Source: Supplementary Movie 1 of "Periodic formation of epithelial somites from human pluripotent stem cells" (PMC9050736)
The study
The authors aggregate about 350 human induced pluripotent stem cells (iPSCs) per well, treat them for 2 days with a WNT activator (CHIR99021), bFGF, and TGFβ and BMP inhibitors, then dilute the cocktail and add 10% Matrigel on day 4. The organoids, called somitoids, are a model of somitogenesis, the making of the embryo's somites (blocks of cells).

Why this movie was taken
It is part of the basic description of somitoid shape. Three live somitoids on day 6 are shown side by side, labelled in the frames: single somites (left), paired somites (middle), separated paired somites (right). Imaging is bright field with a 10× air objective at 37 °C and 5% CO2; there is no fluorescent marker. The paper calls the wide part the body and the chain of round blocks the string of somites. Frames are 10 min apart; the printed clock (hours:minutes) runs from 00:00 to 15:40. No scale is given.

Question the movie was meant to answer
Does the arrangement or number of somites change over time in each type of somitoid, and if so, where and how?

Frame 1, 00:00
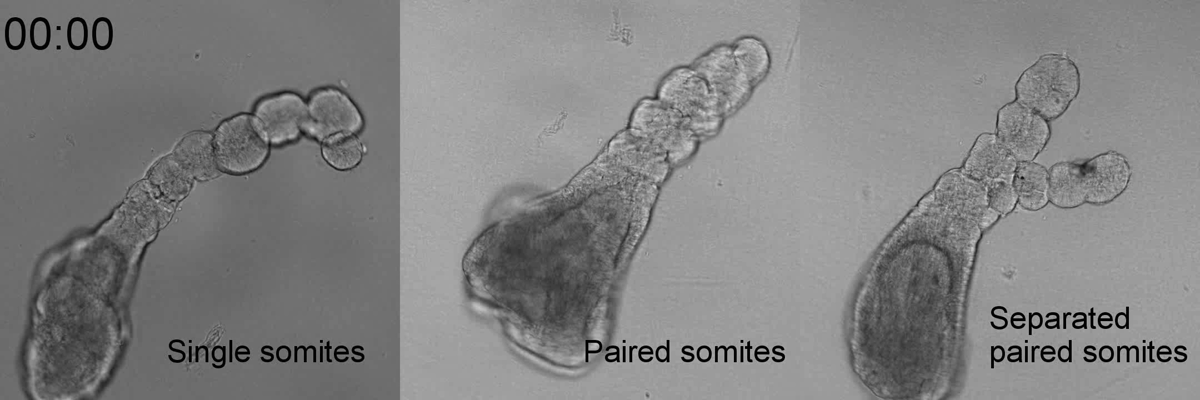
A somitoid is a human model of the embryo's paraxial mesoderm, the tissue that segments into somites. WNT activation and FGF, with TGFβ and BMP blocked, push iPSCs toward presomitic mesoderm. In embryos, presomitic cells oscillate under a segmentation clock (about 5 h in human cells). As they leave high WNT and FGF signalling they turn epithelial, and a cleft cuts off each new somite; here Matrigel probably supplies the matrix for that step. If the same logic holds, new somites should separate at the neck, where body meets string, leaving the oldest at the free tip. About three cycles would fit in this movie, which asks whether somite number and arrangement change.

All three somitoids have already segmented, since each string consists of smooth, rounded blocks divided by clefts. The single type carries one file, with larger blocks toward the tip; the paired type has two rows pressed together; the separated type forks into two arms that meet near the neck. The neck tissue has no deep clefts yet, so it is the likely source of the next somites. The bodies are thick and dark, and in the paired and separated types a denser, sharply outlined core lies within paler tissue continuous with the neck. Bright field cannot identify that core.

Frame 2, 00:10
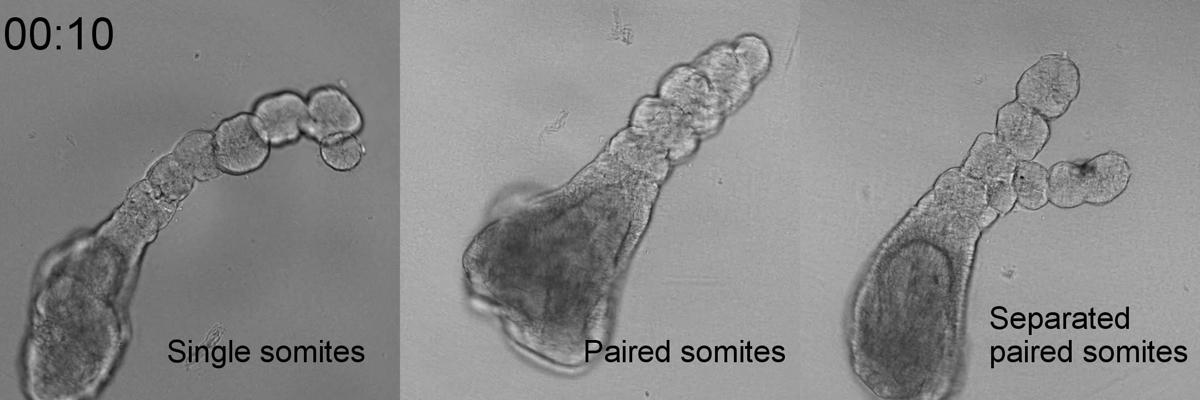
The somitoids keep the same segmentation over these 10 minutes: no somite is added, lost, split or fused in any of the three, and the paired rows and the forked arms hold their arrangement. That is expected if the roughly 5 h human clock sets the pace, because this interval is only about one-thirtieth of a cycle. It also suggests that the formed blocks are mechanically stable, as cohesive epithelial somites should be, though 10 minutes is a weak test.

In the single type, the string next to the body grades from well-divided blocks to tissue with only shallow notches in its margin, and these have not deepened. They may be early or incomplete boundaries, where cells have begun to separate at the surface but no cleft crosses the tissue. Bright field cannot show whether those cells are already epithelial, so the test is whether the notches deepen over the coming hours.

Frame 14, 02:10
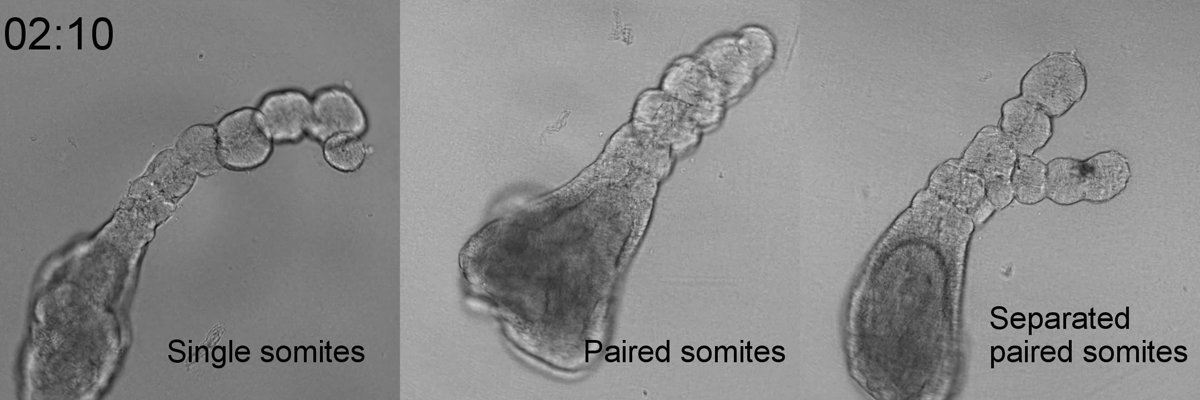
The separated somitoid is cutting off its next segment where body meets string, as predicted. At 00:10 the tissue nearest the body merged into the neck. By about 01:10 its rounding edge could be followed, and by 02:10 a boundary crosses the tissue, with a notch at each margin. The neck just behind bulges slightly at one shoulder and may be the next prospective segment.

The cells on either side are probably becoming epithelial and sorting apart, with matrix filling the gap, though bright field shows only the shape change. A focus shift could sharpen the line, but the rounding outline argues against that alone. Since two hours is under half of a roughly 5 h cycle, this segment was probably specified before filming.

The single type's notches have not clearly deepened, and the paired type's neck has gained no cleft. Older blocks stay distinct, and neither fork nor paired rows rearrange, so the change is local to the separated type's neck.

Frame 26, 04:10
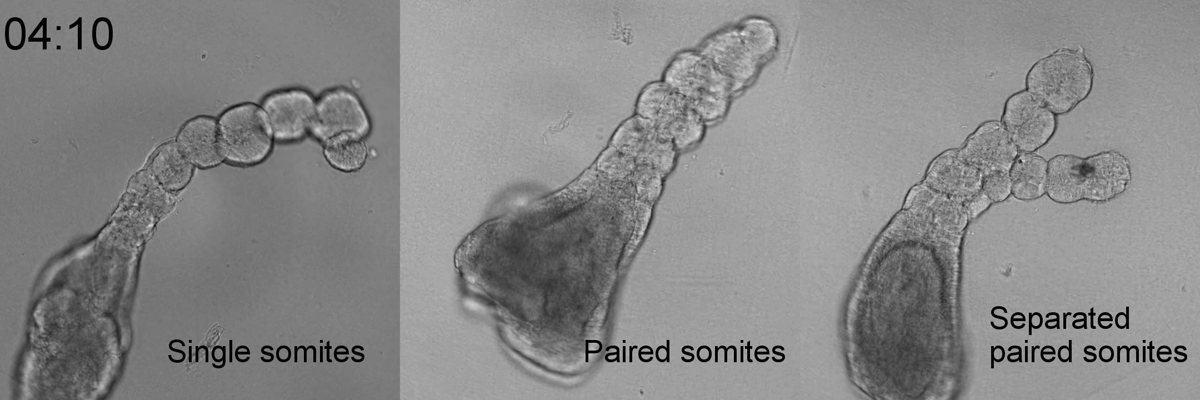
The paired somitoid is now segmenting at its neck, and it does so in both rows. At 02:10 the tissue behind the last clear pair was a nearly smooth cone. Over two hours its cells gathered into rounded blocks on either flank, and by 04:10 notches mark both margins and internal outlines separate the blocks from the body. The two rows change within the same interval, so they may share timing cues from one presomitic source, although matching clock phases cannot be seen here. The change is gradual, as expected if cells epithelialise and compact before a cleft is complete.

In the single type, the block at the body-side end of the well-divided string has rounded up and its notches have deepened, supporting the idea that these were incomplete boundaries. The separated type keeps its newest segment, and the shoulder behind it bulges more but is not clearly cut off. Older blocks neither split nor fuse, so new boundaries remain confined to the body end of each string.

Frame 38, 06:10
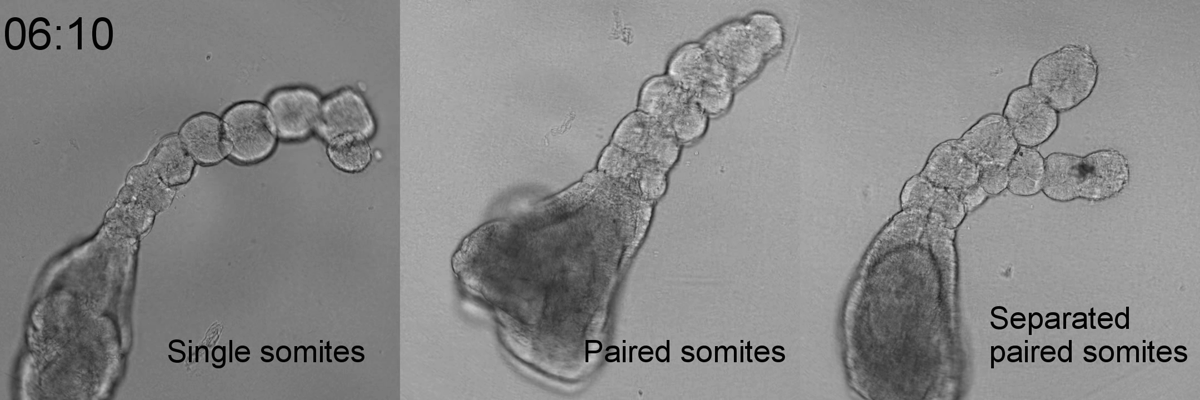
The separated somitoid now cuts off another segment from its neck, this time as a pair. The shoulder that bulged at 04:10 rounds up together with its neighbour across the midline; the margin notches deepen mainly after about 05:00, and by 06:10 a transverse boundary sets both blocks apart from the body. A faint line between the rows continues into the unsegmented neck, so left and right may begin to part before the transverse cleft forms. The previous boundary was clear at about 02:10, so the spacing, roughly three to four hours on the flanks, is compatible with a clock near 5 hours but cannot establish a period.

In the paired type, the pair begun earlier sharpens as its blocks round up, probably reflecting compaction and epithelialisation. Behind it on one flank, a small shoulder with a string-side notch appears from about 05:10, the first sign of the next block.

In the single type, the string near the body is not yet one clean file: it consists of lumps lying partly side by side, and the divisions between the larger two become hard to follow by 06:10, so they may be joining. The block nearer the body becomes more distinct. The well-rounded older blocks keep their number and arrangement.

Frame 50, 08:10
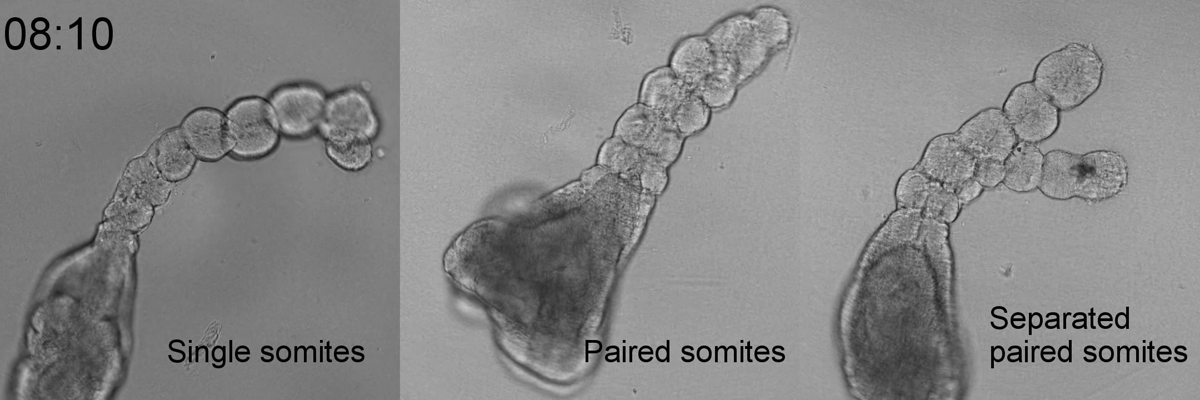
The single somitoid is making its string more truly single file by merging tissue that had been partly subdivided. At 06:10 the stretch behind the well-rounded blocks still held lumps lying partly side by side; by 08:10 their outer notches have become shallow and their outlines run together around a small dark central point, so they probably join as one epithelial block. In other human paraxial mesoderm organoids, somite-like rosettes have radial cells around a central cavity [PMC8906808], but bright field cannot prove that here. Nearer the body, tissue at the narrow junction pinches into what may be one more block.

The paired type advances the small shoulder that appeared on one flank at about 05:10. A notch deepens on its body side from about 07:10, and by 08:10 an internal outline nearly closes it off. The opposite flank stands out as a narrow strip, not yet cut off.

The separated type completes no further transverse cleft. Its last pair is better delimited, and the midline furrow runs more clearly into the unsegmented neck, supporting the suggestion that left and right part first. Most older blocks persist, although the oldest tips begin to lose their smooth outlines, with small surface bumps on one forked arm.

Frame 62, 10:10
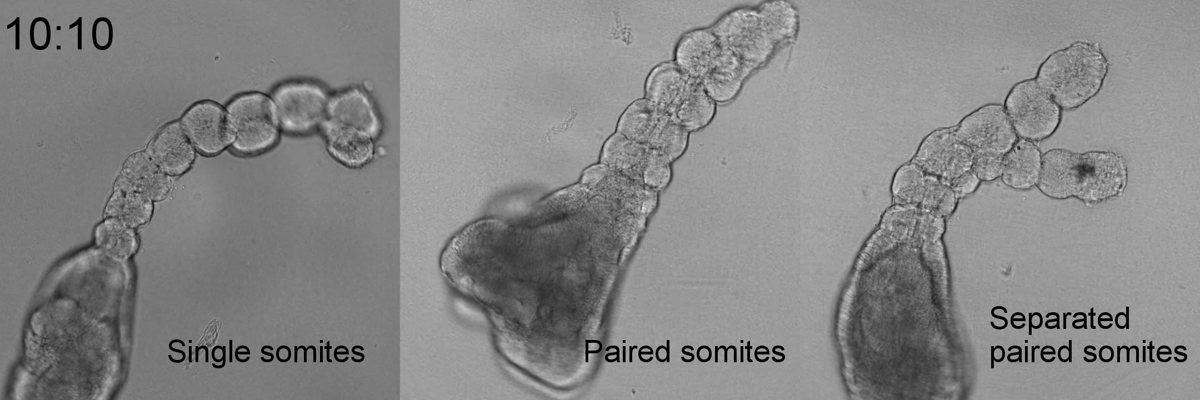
The separated somitoid now cuts off its next pair from the neck tissue that the midline furrow had already divided. The two shoulders round up gradually, and by 10:10 notches and a transverse boundary mark their body side, though less crisply than older boundaries and with one flank ahead of the other. This supports the suggestion that left and right part before the transverse cleft forms. Boundaries clear near 02:10, 06:10 and 10:10 suggest repeated release from the neck, but because each notch deepens over hours and the flanks differ, the intervals are only loosely constrained.

The paired type also segments further, and on both flanks. Behind the last block on the flank that lagged at 08:10, the narrow strip bulges from about 08:40, and by 10:10 a notch on its body side delimits a small block; the opposite shoulder rounds further.

The single type turns its narrow junction into a genuine block: the cells round up and a constriction separates them from the body, probably through epithelialisation and compaction. Farther along, the lumps that were joining keep losing the notch between them.

Most older blocks hold their arrangement, but the oldest block of one forked arm now has a rough edge with small protrusions while its neighbours stay smooth, so its surface cells may be loosening or spreading into the matrix.

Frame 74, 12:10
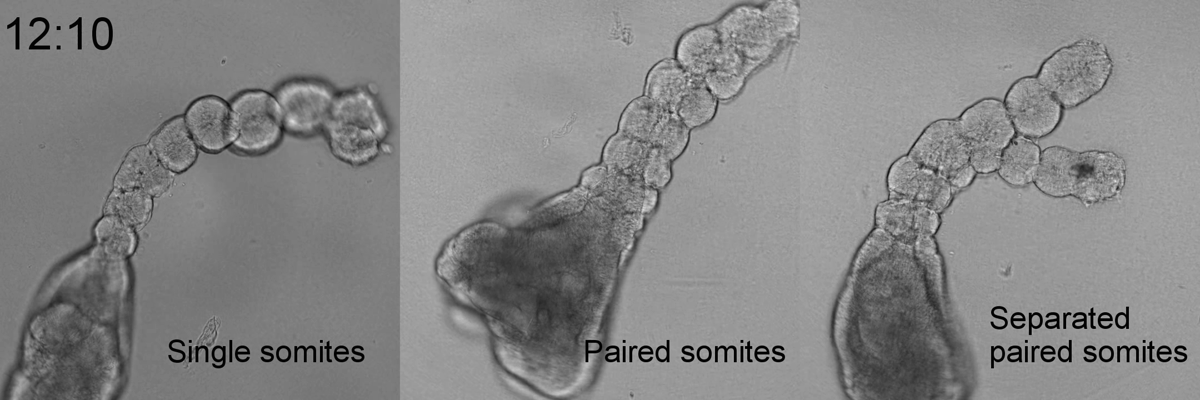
The somitoids consolidate their newest boundaries while the separated type begins to mark off its next pair. Its pair from 10:10 becomes compact, and the body-side boundary sharpens into a clear constriction, probably as cells finish epithelialising. Behind it, the pale tissue on each flank gains a rounded leading end from about 11:40, and one flank gains a faint new margin notch, so the neck is not exhausted. These two prospective blocks lie on either side of darker midline tissue continuous with the core, rather than meeting along a simple furrow.

In the paired type, both newest flank blocks round up, and from the body-side notch of one a faint line runs inward, so that boundary may be extending across the tissue. On the other flank, pale tissue behind the block keeps a curved internal outline against the dense body and may be the next prospective segment.

The single type completes the merging of the lumps in its string: one smooth-edged block now spans them, with cell texture radiating from a dark central point, as expected of an epithelial somite, though polarity is not shown. It keeps its newest block next to the body. Away from the tips, the older blocks of the other two types keep their arrangement; at the single tip, the small end block increasingly overlaps its neighbour.

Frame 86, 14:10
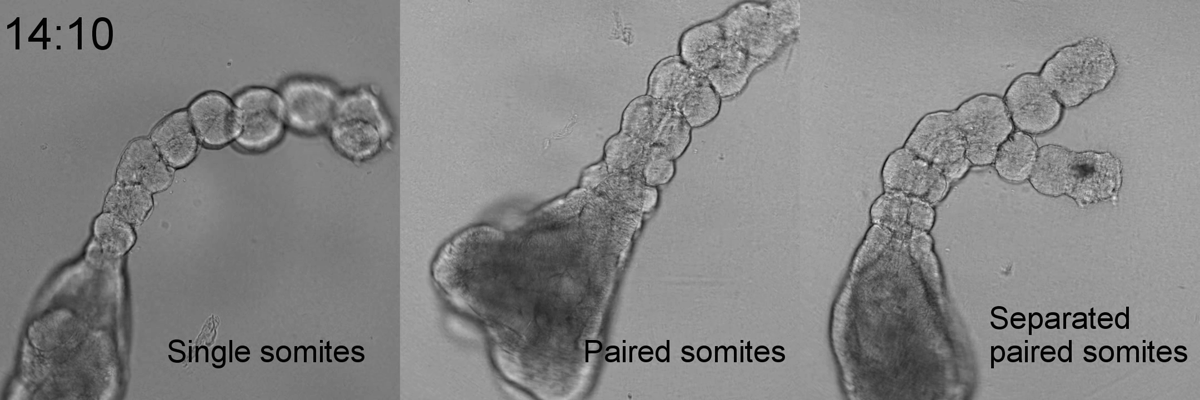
All three somitoids are shaping further blocks where string meets body. In the separated type, the two rounded pieces of pale tissue flanking the core become clearer shoulders, and the notch behind one of them begins to deepen again by about 14:10. No boundary crosses between them, because darker core tissue still occupies the midline, so this pair is at an early stage. Its gradual appearance over more than two hours shows that formation is continuing, but does not give a precise clock phase.

In the paired type, the leading part of the pale flank tissue swells into a small shoulder, and a body-side notch appears between about 13:40 and 14:10, so that tissue is now starting to segment. The persistent curved outline beneath it makes a brief focus shift less likely. On the opposite side, the older block rounds into a near-sphere and the newer one behind it bulges further.

The single type rounds its newest block and, from about 13:10, a small bulge emerges behind it on one flank of the junction, probably the start of another block. The well-rounded blocks between tip and neck keep their number and arrangement, while the tips stay rough.

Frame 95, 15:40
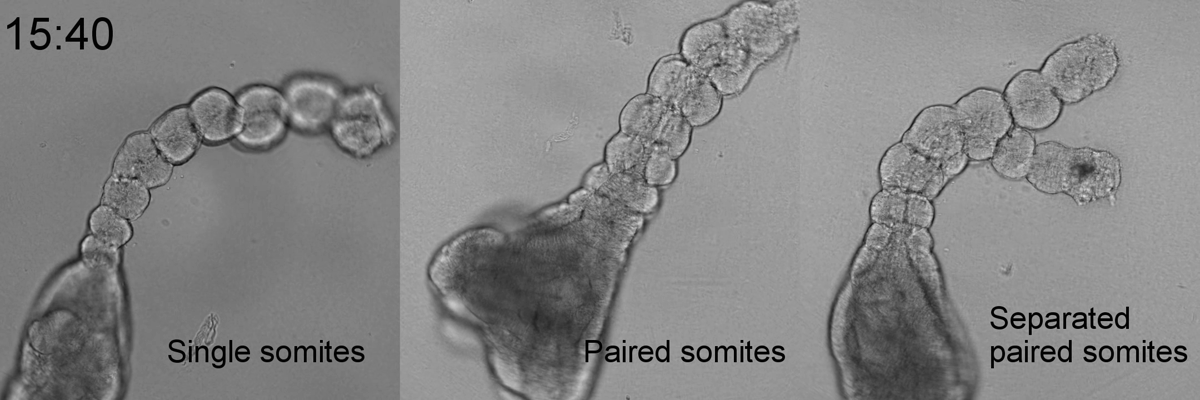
All three somitoids are still segmenting at the body end as filming stops. In the paired type, the small shoulder on the pale flank becomes rounder as its body-side notch deepens, while on the opposite flank a dark transverse line now runs inward from behind the newest bulge; neither boundary crosses the whole tissue.

The single type rounds the bulge behind its newest block into another small block, still broadly joined to the body, probably as cells compact and epithelialise. In the separated type, both shoulders are better outlined and each has a notch on its body side, but core tissue lies between them and no transverse cleft is complete, so this pair remains unfinished.

Over the movie, somite number rises by sequential addition at the neck, and the paired and forked arrangements persist; the single file also persists, although part of it was tidied by joining lumps near the body. Most well-rounded blocks hold. The oldest tips do not: the ends of both forked arms are rough, one with drawn-out protrusions and a shallower constriction behind it, while nearby blocks remain smooth and sharp, so focus alone is an unlikely explanation. Loosening, shedding or spreading of surface cells could each cause this. The timing fits a segmentation clock, but bright field cannot show its oscillations.

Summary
Somitoids model paraxial mesoderm. In embryos, a segmentation clock (about 5 h in human) times the release of presomitic cells, which turn epithelial and separate by clefts. Here the neck, where body meets string, acts as the source: its pale tissue bulges and notches, then is cut off as rounded blocks, so the newest segments lie nearest the body. In the study's matrix series, a somitoid without Matrigel forms no blocks in over 24 h, so the process depends on matrix.

The separated type has clear boundaries near 02:10, 06:10 and 10:10, the last two cutting off pairs; another pair is marked out on the flanks from about 11:40 and is unfinished at 15:40. The paired type forms blocks on both flanks by 04:10, starts a shoulder on one flank at about 05:10 and cuts off a small block on the other by 10:10, then begins another shoulder by 14:10. The single type adds a block by 10:10 and begins another from about 13:10, while lumps farther along its string join into one block by 12:10.

Each notch deepens over hours and the two flanks differ, so intervals range from about 3 to 6 h. In the companion HES7 reporter movie, marked boundaries come about every 4.9 h and reporter peaks about every 5.2 h; similar somitoids show periods of 4.3 to 5 h [PMC12404203]. The pace here is compatible, but bright field shows no oscillations.

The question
Answered for where and how, less so for exact number. Somite number rises in all three types by sequential addition at the neck, while paired and forked arrangements persist. The separated type shows addition most clearly: 00:00, 02:10, 06:10 and 12:10. Its new pairs stay side by side, so the existing fork does not propagate into them. The paired type shows additions at 06:10, 10:10 and 15:40, with the flanks not always in step. The single type adds at 10:10 and 15:40 but also loses subdivisions near its body (06:10, 08:10, 12:10), so its visible lumps do not map one to one onto somites. Counts remain uncertain because some clefts are incomplete, the paired tip leaves view, and one somitoid per type gives no variability.

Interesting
The separated type's midline furrow enters the neck before the transverse cleft (06:10, 08:10), and later darker core tissue lies between the flanks (12:10, 15:40). A stained day-7 somitoid from the same study has a SOX2-positive body with a SOX2-positive tongue reaching between SOX2-low flanks, so the core may be neural-like or progenitor tissue that helps keep left and right apart. In chick, somite epithelialisation also begins medially [PMC2759537]. I am moderately sure of the sequence, not of the cell identity. Live SOX2 and membrane reporters could test it.

In the single type, neighbouring lumps merge into one block with radial texture around a central point (06:10 to 12:10). Early boundaries may be provisional, with cells re-sorting until one apical centre wins. I am fairly sure they join in outline. Live ZO-1 and N-cadherin imaging would show whether lumens fuse.

The newest blocks are smaller than many older ones at 15:40, but size at birth is not final: one block on the paired flank widens by roughly a quarter to a half from 04:10 to 15:40. Growth therefore explains at least part of the gradient, though flattening or emergence from the body could contribute. Volumes and cell counts at birth and later would separate this from a shrinking supply.

The oldest tips become rough-edged from about 06:10 to 10:10, with protrusions on one forked arm while neighbouring blocks stay smooth. This could be epithelial breakdown toward mesenchyme, cell shedding or spreading into matrix. I am sure of the roughness, not the cause. Z-stacks with ZO-1, N-cadherin, PAX1 and cell-death markers would discriminate.

